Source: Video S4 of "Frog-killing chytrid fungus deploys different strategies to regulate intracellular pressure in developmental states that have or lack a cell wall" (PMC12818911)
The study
The authors use live imaging, osmotic changes and inhibitors to ask how this fungus handles internal pressure in its walled stage (sporangium) and its wall-less swimming stage (zoospore).

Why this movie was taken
It tests whether small, round, membrane-bound organelles in zoospores behave as contractile vacuoles, which pump out water in other organisms. Strain JEL423 zoospores are flattened under agarose in dilute salt buffer. Four bright-field panels, no fluorescent marker: top, 0 (left) and 100 mM (right) sorbitol, which raises external osmolarity; bottom, 0 (left) and 50 nM (right) Bafilomycin-A1, a vacuolar-ATPase inhibitor. Cells were under the pad about 30 min (sorbitol) or treated 35 min (Bafilomycin). The matching figure uses an inverted look-up table, so the movie probably does too; its arrowheads mark the organelles of interest. Acquired every 250 ms; clock (min:s) 00:00 to 03:00. The bottom-right panel is black by the last frame. Scale bars 5 µm.

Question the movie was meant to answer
Do the number, size or dynamics of these organelles depend on external osmolarity and on vacuolar-ATPase activity, and if so how?

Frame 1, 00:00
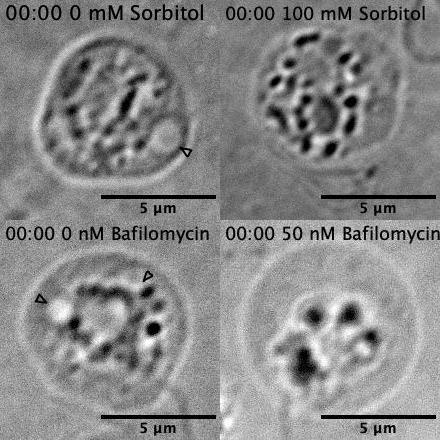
A *Bd* zoospore has no wall, so its plasma membrane cannot hold back much turgor. In dilute buffer its solute-rich cytoplasm should draw in water continuously, and the cell must export that water or swell. In amoebae and algae, contractile vacuoles do this: vacuolar-ATPase pumps protons into the organelle, the gradient drives solute uptake, water follows, and the filled vacuole empties outside. If these organelles work the same way, sorbitol should reduce their load by weakening water entry, and Bafilomycin should stop them filling.

Both untreated cells already contain candidates. The 0 mM sorbitol cell holds one smooth, round compartment about 1.5 µm wide against the plasma membrane, well placed to discharge. The 0 nM Bafilomycin cell has a smaller one, about 1 µm, near its edge, while its second marked site shows no obvious vacuole, perhaps because it is between fillings. The 100 mM sorbitol cell shows no clear equivalent among its dense granules, probably lipid droplets and other organelles. The Bafilomycin cell also lacks a marked vacuole; its organelles cluster inside a wide, clear peripheral cytoplasm. That could reflect swelling, but flattening and cell-to-cell variation could do the same. One frame cannot show pumping; repeated filling and collapse would.

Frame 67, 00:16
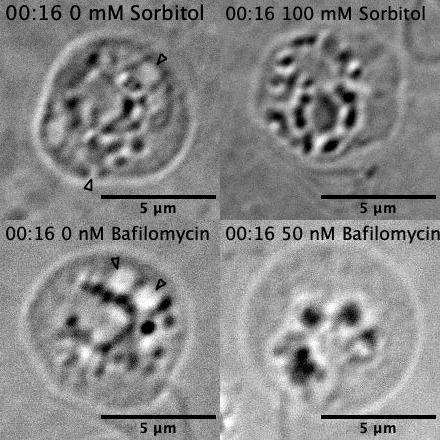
Both untreated zoospores now cycle their vacuoles, filling one site while another empties, as contractile vacuoles should. In the 0 nM Bafilomycin cell, the first vacuole swells slightly, then shrinks in place after about 00:08 and is gone by 00:14. Two others grow from small, irregular patches into round vacuoles about 1 µm wide, one at the site I suggested was between fillings. In the 0 mM sorbitol cell, a second vacuole appears farther along the periphery and is already round, about 1 µm, by 00:03. The first stays full beside it until about 00:07, then contracts in place and is gone by 00:11, so two full vacuoles can coexist.

Visible filling ranges from about three seconds in that case to roughly ten in the other cell, while emptying takes a few seconds. The fastest filling probably includes fusion of vesicles already loaded. Release itself is not visible, though shrinkage in place argues against simple drift out of focus. Staggered cycles would probably keep water export steadier.

The 100 mM sorbitol and Bafilomycin cells show no comparable cycle; their granules merely shift or flicker. That fits less water entry and blocked filling, respectively, but 16 s could miss a slower cycle.

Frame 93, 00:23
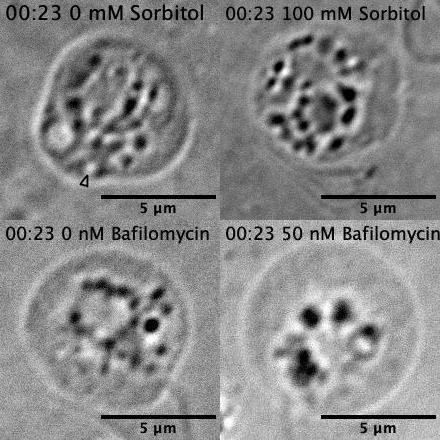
The untreated zoospores now discharge the vacuoles they had filled. In the 0 nM Bafilomycin cell, both marked vacuoles stay full until about 00:20. One is then gone by 00:21, while its neighbour shrinks in place to a remnant and disappears by 00:23. Nearby granules move into the vacated space, supporting real collapse over loss of focus. In the 0 mM sorbitol cell, the marked vacuole shrinks around 00:20 and is gone by about 00:22.

The two neighbours emptied within seconds of each other, so my suggestion that staggering steadies export does not hold for this pair; they may share a trigger or simply have filled together. Neither cell visibly shrinks, as expected if each micron-wide vacuole holds only a tiny fraction of cell volume.

At another edge of the 0 mM cell, an unmarked, elongated compartment rounds up by about 00:18 and widens to roughly 1.2 µm. A change from elongated to round in one place is what a filling vacuole would do, so it is probably the next one. The 100 mM sorbitol and Bafilomycin cells still show no fill-and-collapse cycle, only granule movement.

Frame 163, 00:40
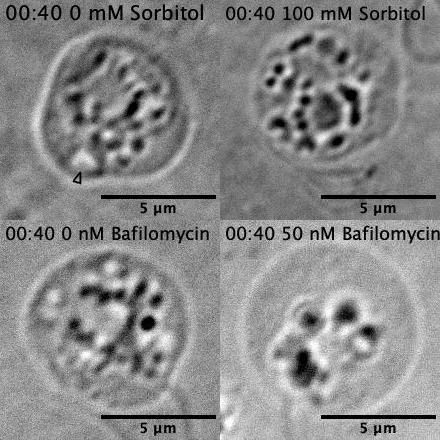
The 0 mM sorbitol zoospore is alternating between two vacuoles. The unmarked compartment that rounded up at its edge stays full until about 00:32 and is gone by 00:35, so it is very likely another contractile vacuole. Meanwhile the marked site grows from a small spot to an irregular compartment about 1 µm across by 00:40. That takes about 17 s and is not yet complete, so filling time varies widely between sites. The uneven outline may mean that smaller vesicles are fusing into it, though early collapse could look similar.

The 0 nM Bafilomycin cell is refilling after its discharge and has already released some of what it collected. Patches appear at one side from about 00:26 and gather by 00:36 into two small clusters, but both fade almost together between about 00:38 and 00:40 while the granules beside them stay sharp. That is probably a small early discharge, though transfer into neighbours is possible. Rounded compartments at other edges persist and are still filling.

The 100 mM sorbitol and Bafilomycin cells still only shuffle granules. Forty seconds is long enough for an untreated-like cycle, so any pumping there must be much slower, smaller or absent.

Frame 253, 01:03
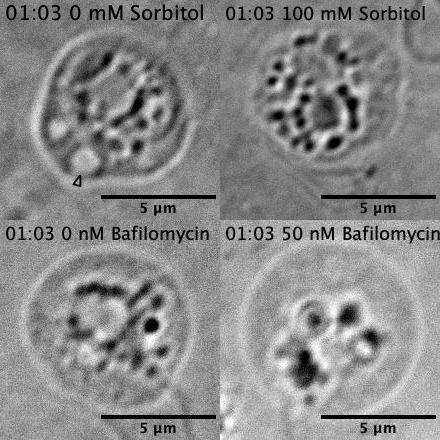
The 0 nM Bafilomycin zoospore completes another round of water collection and release, with several vacuoles emptying close together. Small compartments enlarge and merge or rearrange into three prominent round vacuoles, the largest about 1 µm wide, by 00:52. The two neighbours along one side stay full until about 00:54 and are gone by 00:57; the third shrinks last and is gone by about 01:01. Nearby granules stay sharp, favouring real emptying over focus drift. Discharges in this cell have now come near 00:13, 00:21, 00:39 and 00:55-01:01, so it releases water in uneven groups rather than at one fixed interval.

In the 0 mM sorbitol cell, the marked vacuole was filling, so its uneven outline at 00:40 was not early collapse. It stays angular until about 00:52, then rounds up to about 1.4 µm by 00:59, probably as incoming water stretches its membrane. It is slightly smaller by 01:03, perhaps starting to empty, while a second vacuole has appeared beside it.

The 100 mM sorbitol and Bafilomycin cells still show no cycle after a minute, strengthening the case that pumping there is absent or much slower.

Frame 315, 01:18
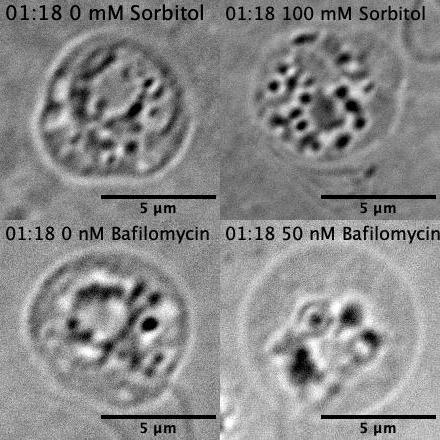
The 0 mM sorbitol zoospore now empties its marked vacuole, confirming that the slight shrinkage at 01:03 was the start of discharge. The vacuole contracts in place from about 1.3 to 1 µm by 01:05, already a loss of roughly half its volume if it is near-spherical, and is gone by 01:08. Filling took tens of seconds, so release probably follows an opening to the outside rather than reversal of the slow filling process.

Its neighbour stays full, so the two do not share an obligatory trigger. It enlarges slightly by about 01:11, then becomes uneven and angular, while another elongated compartment develops beside it along the cell edge. They may be preparing to merge, but no fusion is visible.

The 0 nM Bafilomycin cell is gathering water again: small, irregular compartments expand around its granules by 01:18, and a small round one appears alone near the far cell edge from about 01:10. The 100 mM sorbitol cell keeps rearranging its granules, whereas the Bafilomycin cell's organelles hardly change position; neither cell fills and collapses a vacuole.

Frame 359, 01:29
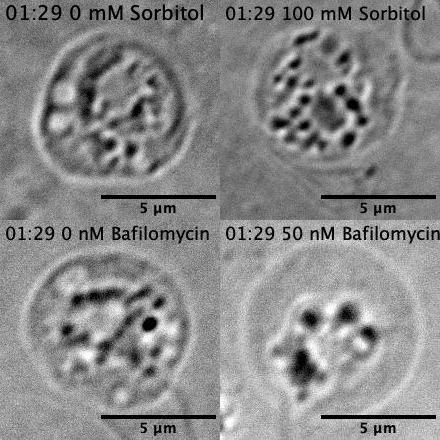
The 0 mM sorbitol zoospore is filling two peripheral vacuoles side by side, and they remain separate, so my suggestion that they might merge is not supported so far. Both were angular at 01:18. The one nearer the site that emptied at 01:08 rounds up to about 1.1 µm by 01:24, while the narrow one beside it widens more slowly and is round, about 1 µm, by 01:29. This again fits membrane stretched taut by incoming water. The first looks slightly smaller at 01:29, possibly the start of discharge, but the change is too small to call.

The 0 nM Bafilomycin cell collects and releases at the same time. Above its granule row, a domed vacuole just under 1 µm fills by about 01:20, then shrinks in place from 01:25 and is gone by about 01:27. Discharge is likely, although a pale compartment enlarging beside it could have taken some of its contents. A smaller compartment on the next side brightens by 01:25 and fades by 01:28, while the isolated one near the far edge stays full. Release can therefore be local while most of the cell is still collecting.

The 100 mM sorbitol cell shows only granule movement. In the nearly still Bafilomycin cell, one organelle turns from ringed to solid, more likely a change in its depth than filling or emptying.

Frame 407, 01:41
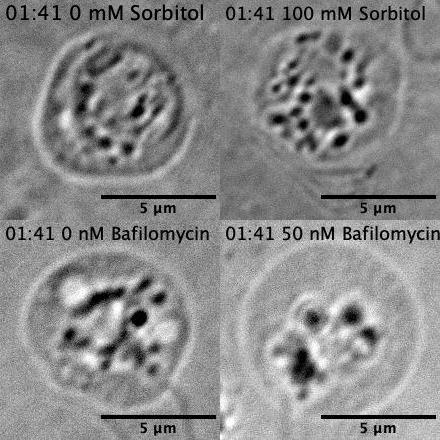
The 0 nM Bafilomycin zoospore nears the end of its filling phase, gathering scattered fluid compartments into two large vacuoles. On one side, patches merge or rearrange into an oval by about 01:35, which rounds up to just over 1 µm by 01:41. On the other, two touching compartments persist until 01:39, then a single, sharply rounded vacuole replaces them by 01:41. Fusion is the likeliest reading, though the smaller partner could have emptied. The isolated peripheral vacuole vanishes between 01:29 and 01:31 while the others keep filling, so discharge again is not synchronous across this cell.

The 0 mM sorbitol zoospore empties its adjacent pair one after the other, so they did not merge. The first, already shrinking at 01:29, is gone by about 01:31; its neighbour stays full until about 01:38 and is gone by 01:41, ten seconds later although the two nearly touch. The first site looks empty for about five seconds before a small spot appears there near 01:37 and brightens, so it is probably refilling rather than holding a remnant.

The 100 mM sorbitol and Bafilomycin cells still show no filling and collapse.

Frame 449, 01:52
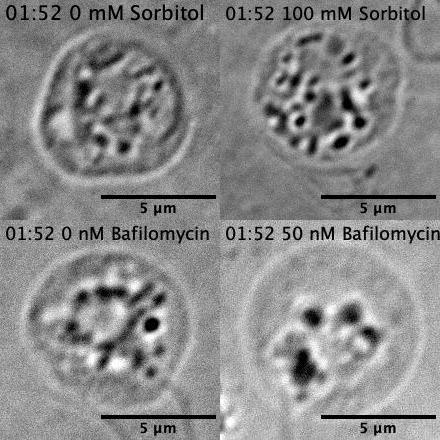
The 0 nM Bafilomycin zoospore now discharges both large vacuoles almost together, though they lie about 4 µm apart on opposite sides of the cell. Both are still full at 01:43, have contracted in place by 01:45 and are gone by 01:47. Such timing across the cell revives the idea of a shared trigger, perhaps membrane tension or a cytoplasmic signal, although similar filling times could also explain it. Granules stay sharp, and one moves about half a micron into the vacated space. Single vacuoles emptied near 01:26 and 01:30, so this joint release is not the only way the cell exports water, and its discharges follow no fixed period. Collection restarts within seconds: an irregular compartment appears at the cell edge by 01:48 and lengthens by 01:52.

In the 0 mM sorbitol cell, refilling at the first of the two emptied sites continues. Two patches there enlarge side by side and by 01:52 form one angular compartment about 1 µm wide, probably by fusion.

The 100 mM sorbitol and Bafilomycin cells still show no filling and collapse.

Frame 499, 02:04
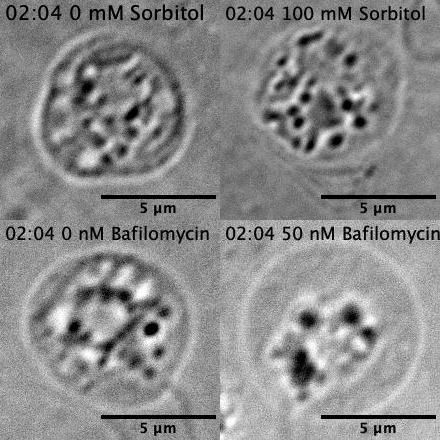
The 0 mM sorbitol zoospore completes another cycle while two other sites take over water collection. The angular compartment rounds up by 01:54, then shrinks from about 01:56 and is no longer a distinct vacuole by about 02:00, leaving only patches nearby. That region last emptied near 01:31, so one round took nearly 30 s. As it empties, a compartment appears farther along the cell edge and grows to about 1 µm by 02:04. At the opposite edge a pale compartment takes shape from about 01:59 and also approaches 1 µm, probably another vacuole filling. Alternating sites again keep this cell exporting water in small, frequent portions.

The 0 nM Bafilomycin zoospore is in its collecting phase, 17 s after its last burst. The irregular edge compartment gathers into an oval about 1 µm long, and patches at another edge enlarge, probably by fusion plus water entry. A small compartment among the granules fades by about 02:00; it may have discharged early, merged or left focus.

The 100 mM sorbitol and Bafilomycin cells, after two minutes, still show only granule movement.

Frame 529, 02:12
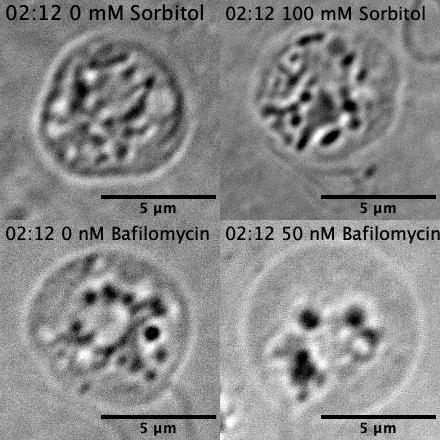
The 0 nM Bafilomycin zoospore discharges several vacuoles close together again, only about 24 s after its last burst, so the timing varies with how quickly individual vacuoles fill. The oval edge compartment rounds up to about 1 µm by 02:06, shrinks slightly by 02:09 and is gone by 02:11. The vacuole on the opposite side of the granule cluster starts shrinking around the same time and is only a remnant by 02:12, while smaller neighbours fade. This near-coincidence again fits a shared trigger without proving one. A small spot persists beside the first site, possibly the next vacuole.

In the 0 mM sorbitol zoospore, the compartment full at 02:04 shrinks in place from about 02:08 and is gone by about 02:11. The pale compartment at the opposite edge meanwhile rounds up and widens from about 0.9 to 1.2 µm, as a filling vacuole should, although only a later collapse would prove it.

The 100 mM sorbitol cell only rearranges granules, and the Bafilomycin cell's organelles barely move.

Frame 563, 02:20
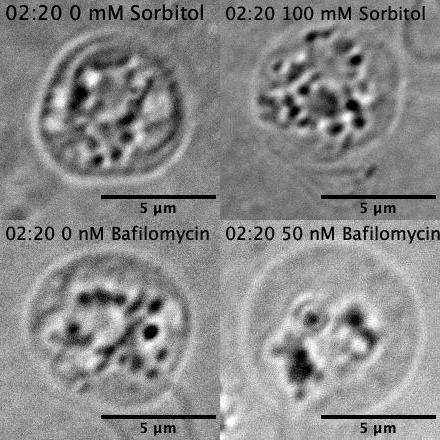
Both untreated zoospores are mainly in the collecting phase, with no clear discharge of a large vacuole. In the 0 mM sorbitol cell, the pale edge compartment persists at 1 µm or slightly more. It keeps its place while nearby granules move, so a vacuole is more likely than a passing focus effect, but only collapse would settle it. Patches along the opposite edge broaden and are probably refilling.

In the 0 nM Bafilomycin cell, a pale, irregular area expands at the edge beside the granules, probably small compartments gathering fluid. The spot left after the last burst becomes diffuse instead of rounding up, so it is not yet the next vacuole I suggested; it may have emptied, dispersed or left focus.

The 100 mM sorbitol cell's granules move inward, and some elongated ones look compact, probably by rotating. In the Bafilomycin cell, one organelle changes from solid to ringed around 02:16, the reverse of the change at 01:29, supporting movement in depth. Neither cell shows filling and collapse.

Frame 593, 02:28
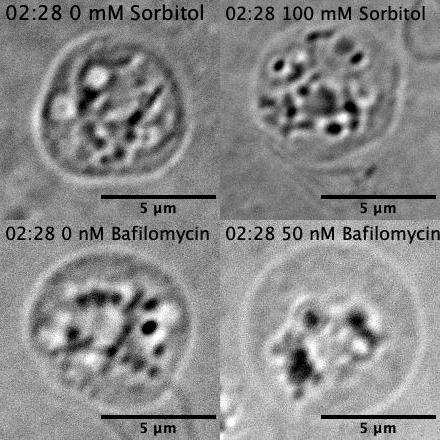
The 0 mM sorbitol zoospore now empties the pale edge compartment, providing the collapse I said was needed to identify it as a contractile vacuole. It starts to contract in place after about 02:21, is near 1 µm by 02:24, smaller by 02:26 and gone by 02:28. Having taken shape around 02:00, it completed its visible cycle in just under 30 s.

The opposite side of this cell is meanwhile filling. An uneven edge patch rounds into a vacuole about 1 µm wide by 02:24 and stays full; the smaller spot beside it shrinks and vanishes by 02:27, by discharge or perhaps by fusion. A bright spot deeper in the cell also swells into a sharply rounded compartment just under 1 µm, probably another vacuole. Export therefore again passes between independently timed sites.

The 0 nM Bafilomycin zoospore is still collecting, with edge patches enlarging beside its granules and no large discharge. The 100 mM sorbitol and Bafilomycin cells still show only granule movement.

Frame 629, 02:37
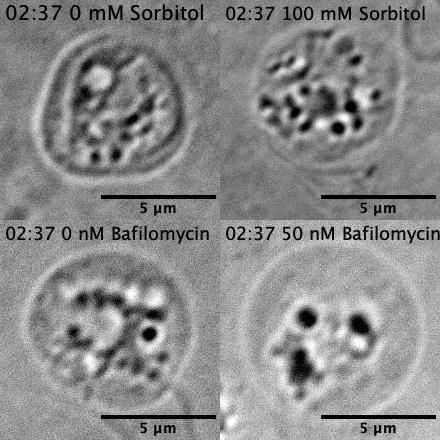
The 0 nM Bafilomycin zoospore ends its collecting phase by discharging at opposite edges about 5 s apart, which weakens the shared trigger I suggested and favours separate timing by how fast each vacuole fills. The irregular compartment beside the granules on one side is gone by 02:31. On the other side, patches round up into a vacuole about 1.2 µm wide by 02:31, probably by fusion plus water entry; it contracts slightly by 02:34 and is gone by 02:35, about 24 s after the last burst. Two smaller compartments are already prominent near the first site, so collection restarts before the round is over.

The 0 mM sorbitol zoospore empties its edge vacuole, which shrinks by 02:32 and is gone by 02:34. The deeper one stays full and enlarges slightly, to just over 1 µm, so it is again timed independently.

The 100 mM sorbitol and Bafilomycin cells show no filling and collapse. Bafilomycin-cell organelles become darker and more compact, probably by moving in depth.

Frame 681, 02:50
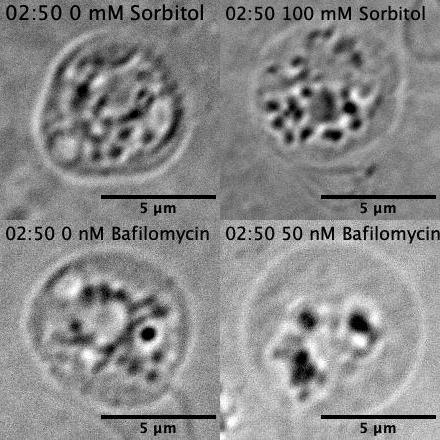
The 0 mM sorbitol zoospore now empties its deeper compartment, showing that it too is a contractile vacuole. It stays full until about 02:43, shrinks in place by 02:48 and is gone by 02:50. Because the cell is flattened, a vacuole that looks internal may actually touch the membrane above or below, so discharge need not occur at the visible edge. Two other sites take over meanwhile: one edge vacuole rounds up to about 1.2 µm by 02:46 and remains, while an elongated compartment widens along the opposite edge.

The 0 nM Bafilomycin zoospore's paired compartments give way to one by 02:39, probably by fusion. This vacuole holds until 02:43 and is gone by 02:46, as granules shift. That site last emptied near 02:31, so it can cycle in about 15 s. Across the cell, another vacuole grows to about 1 µm, supporting independent timing.

The 100 mM sorbitol and Bafilomycin cells still show granule movement without a clear cycle.

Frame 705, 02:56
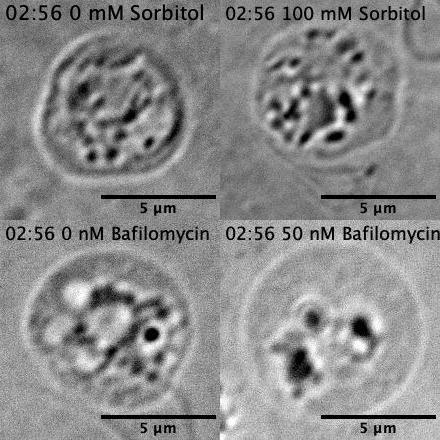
The 0 mM sorbitol zoospore discharges the edge vacuole that rounded up by 02:46. It is still full, about 1.2 µm wide, at 02:51, then contracts by 02:52 and is gone by 02:53. Granules beside it stay sharp, so collapse is again likelier than focus drift. On the opposite side, the elongated compartment broadens into an oval by about 02:53 and has not clearly emptied, so collection passes to another independently timed site.

The 0 nM Bafilomycin zoospore is filling at several sites at once. The compartment beside its granule row rounds up to just over 1 µm by about 02:54 and stays full. Two paler compartments on the same side enlarge by 02:56, probably by water entry plus fusion of smaller vesicles.

The 100 mM sorbitol cell changes its outline slightly as granules rearrange, so its lack of pumping probably does not mean a dead cell. The Bafilomycin cell still shows no filling or collapse.

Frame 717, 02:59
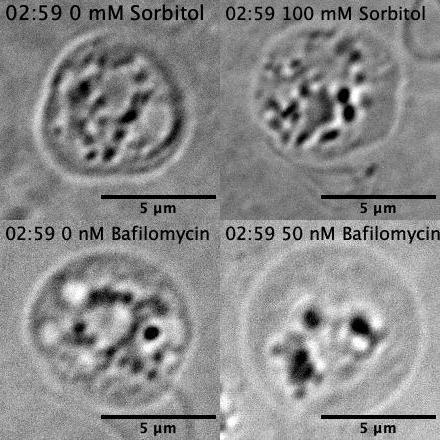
The untreated zoospores are still collecting water as the recording ends, with no complete discharge in these three seconds. In the 0 mM sorbitol cell, the oval compartment rounds and broadens to about 1.3 µm against the cell edge, probably close to full. In the 0 nM Bafilomycin cell, the vacuole beside the granule row stays full. One pale neighbour becomes smaller but more sharply rounded, and the other shrinks and fades; they may be starting to empty, but a focus shift is possible. Another compartment brightens at the opposite edge.

Neither the 100 mM sorbitol nor the Bafilomycin cell shows a fill-and-collapse cycle in three minutes, whereas untreated sites often cycled in 15-30 s. This supports contractile vacuoles whose load depends on osmotic water entry and whose filling needs vacuolar-ATPase. With one cell per condition, it cannot establish typical number or size.

The Bafilomycin cell needs two cautions. A bright, round spot about 0.7 µm wide beside its dark organelles has persisted since the start without collapsing; it could be a stalled vacuole or light bent by its neighbours. Its organelles have also rearranged much less than those of the other cells, so general loss of activity, not only a blocked pump, could explain the lack of cycling. Its outline stays steady, so it is not visibly swelling now.

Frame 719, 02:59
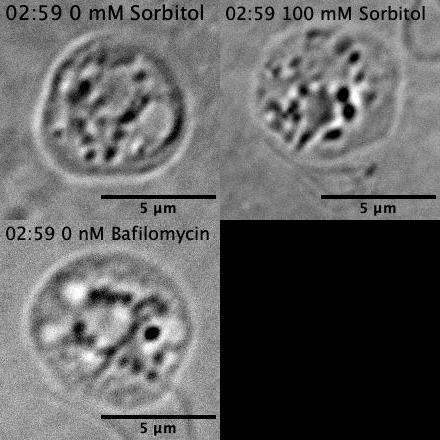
The zoospores do not visibly change their water balance in this last fraction of a second, which is far shorter than even the few-second collapse of a vacuole. The 0 mM sorbitol cell still holds its broad vacuole, about 1.3 µm wide, against the cell edge, and the 0 nM Bafilomycin cell keeps its vacuole full beside the granule row. That cell's two paler compartments also persist, and the one I thought had faded is at least as distinct as before. This weakens my suggestion that they were starting to empty and makes a small focus shift or flicker likelier.

Granules in the 100 mM sorbitol cell shift slightly, again without a vacuole filling. The Bafilomycin cell's panel goes black because its clip ends, so its disappearance is not lysis. Its last visible state, an intact outline with no pumping vacuole, leaves the earlier conclusion unchanged.

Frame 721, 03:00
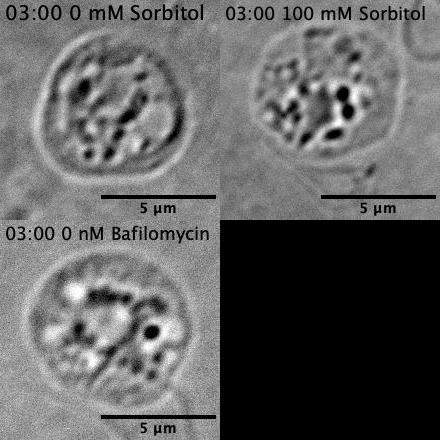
The untreated zoospores end the recording still loaded with water: no vacuole empties in this last fraction of a second. The 0 mM sorbitol cell keeps its broad vacuole, about 1.3 µm wide, against the cell edge. The 0 nM Bafilomycin cell keeps the full vacuole beside its granule row and both paler compartments, so those were not partway through the quick collapse seen earlier.

The 100 mM sorbitol cell rearranges small granules on one side around two pale spots, each under about half a micron. These are too small and brief to count as filling vacuoles, and probably reflect granules moving in depth, but they are a reminder that very small vacuoles could be missed here.

The earlier conclusion stands, with one limit: Bafilomycin inhibits vacuolar-ATPase on other acidic organelles too, so this movie alone cannot show that the pump acts directly on the contractile vacuole membrane.

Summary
A *Bd* zoospore has no wall to resist swelling, so in dilute buffer it must export the water that enters by osmosis. Both untreated cells do this with several contractile vacuoles. Small, irregular compartments enlarge, probably by water entry and fusion, round up to about 1-1.5 µm, then shrink in place within a few seconds.

The 0 mM sorbitol cell passes this work between sites: its first large vacuole is gone by 00:11, others by 00:22, 00:35 and 01:08, and an adjacent pair empties ten seconds apart, by 01:31 and 01:41. Further collapses end by 02:00, 02:11, 02:28, 02:34, 02:50 and 02:53. The 0 nM Bafilomycin cell often empties vacuoles in groups, ending near 00:23, 01:01, 01:47, 02:12 and 02:35, but single or small ones also go in between (near 00:14, 00:39, 01:26, 01:30 and 02:46), so there is no fixed period. Many cycles take 15-30 s, though one vacuole took about 45 s from first spot to collapse. The 100 mM sorbitol and 50 nM Bafilomycin cells never visibly fill and collapse a vacuole; the first keeps rearranging its granules, while the second's organelles move little. Discharge to the outside is inferred, since the released fluid cannot be seen.

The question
The movie answers partly. It clearly shows that dynamics differ: untreated cells fill and empty vacuoles repeatedly (for example 01:03-01:08, 01:43-01:47 and 02:21-02:28), whereas neither treated cell does so over about three minutes. Visible vacuoles are also fewer, with no clear one under either treatment (compare 00:00, 01:18, 02:04 and 02:50), apart from a bright 0.7 µm spot in the Bafilomycin cell that never collapses and could be a stalled vacuole or an optical effect. This fits filling that depends on osmotic water entry and vacuolar-ATPase activity. Size dependence is unresolved, because treated cells offer no sure vacuole to measure and very small ones could be missed. One cell per condition, only one dose of each treatment and no before-and-after record of the same cell leave typical effects, graded responses and direct action on the vacuole untested. Because the Bafilomycin cell's contents are so still, general loss of activity is not excluded.

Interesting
1. The 0 nM Bafilomycin cell empties two vacuoles about 4 µm apart almost together (01:43-01:47), yet other discharges are about 5 s apart or solitary. A shared trigger, such as calcium or membrane tension, is possible, but similar filling times may suffice; confidence is low. Compare many cells' discharge intervals with shuffled timings, alongside calcium imaging.

2. Vacuoles change from angular patches to round compartments before emptying, at sites that recur or shift. This suggests fusion of smaller vesicles, then membrane tension, with several possible discharge points; confidence is moderate for fusion, low for fixed pores. Image a vacuole membrane marker in three dimensions and map collapse sites.

3. The Bafilomycin cell keeps a steady outline, about 7.8 µm wide, without visible pumping. It may have reached a new water balance by losing solutes or limiting water entry, though flattening hides volume, it may have swollen before recording, and its quiet organelles could mean a failing cell; confidence is low. Measure cell volume from drug addition with a viability marker, then apply a hypoosmotic shock.

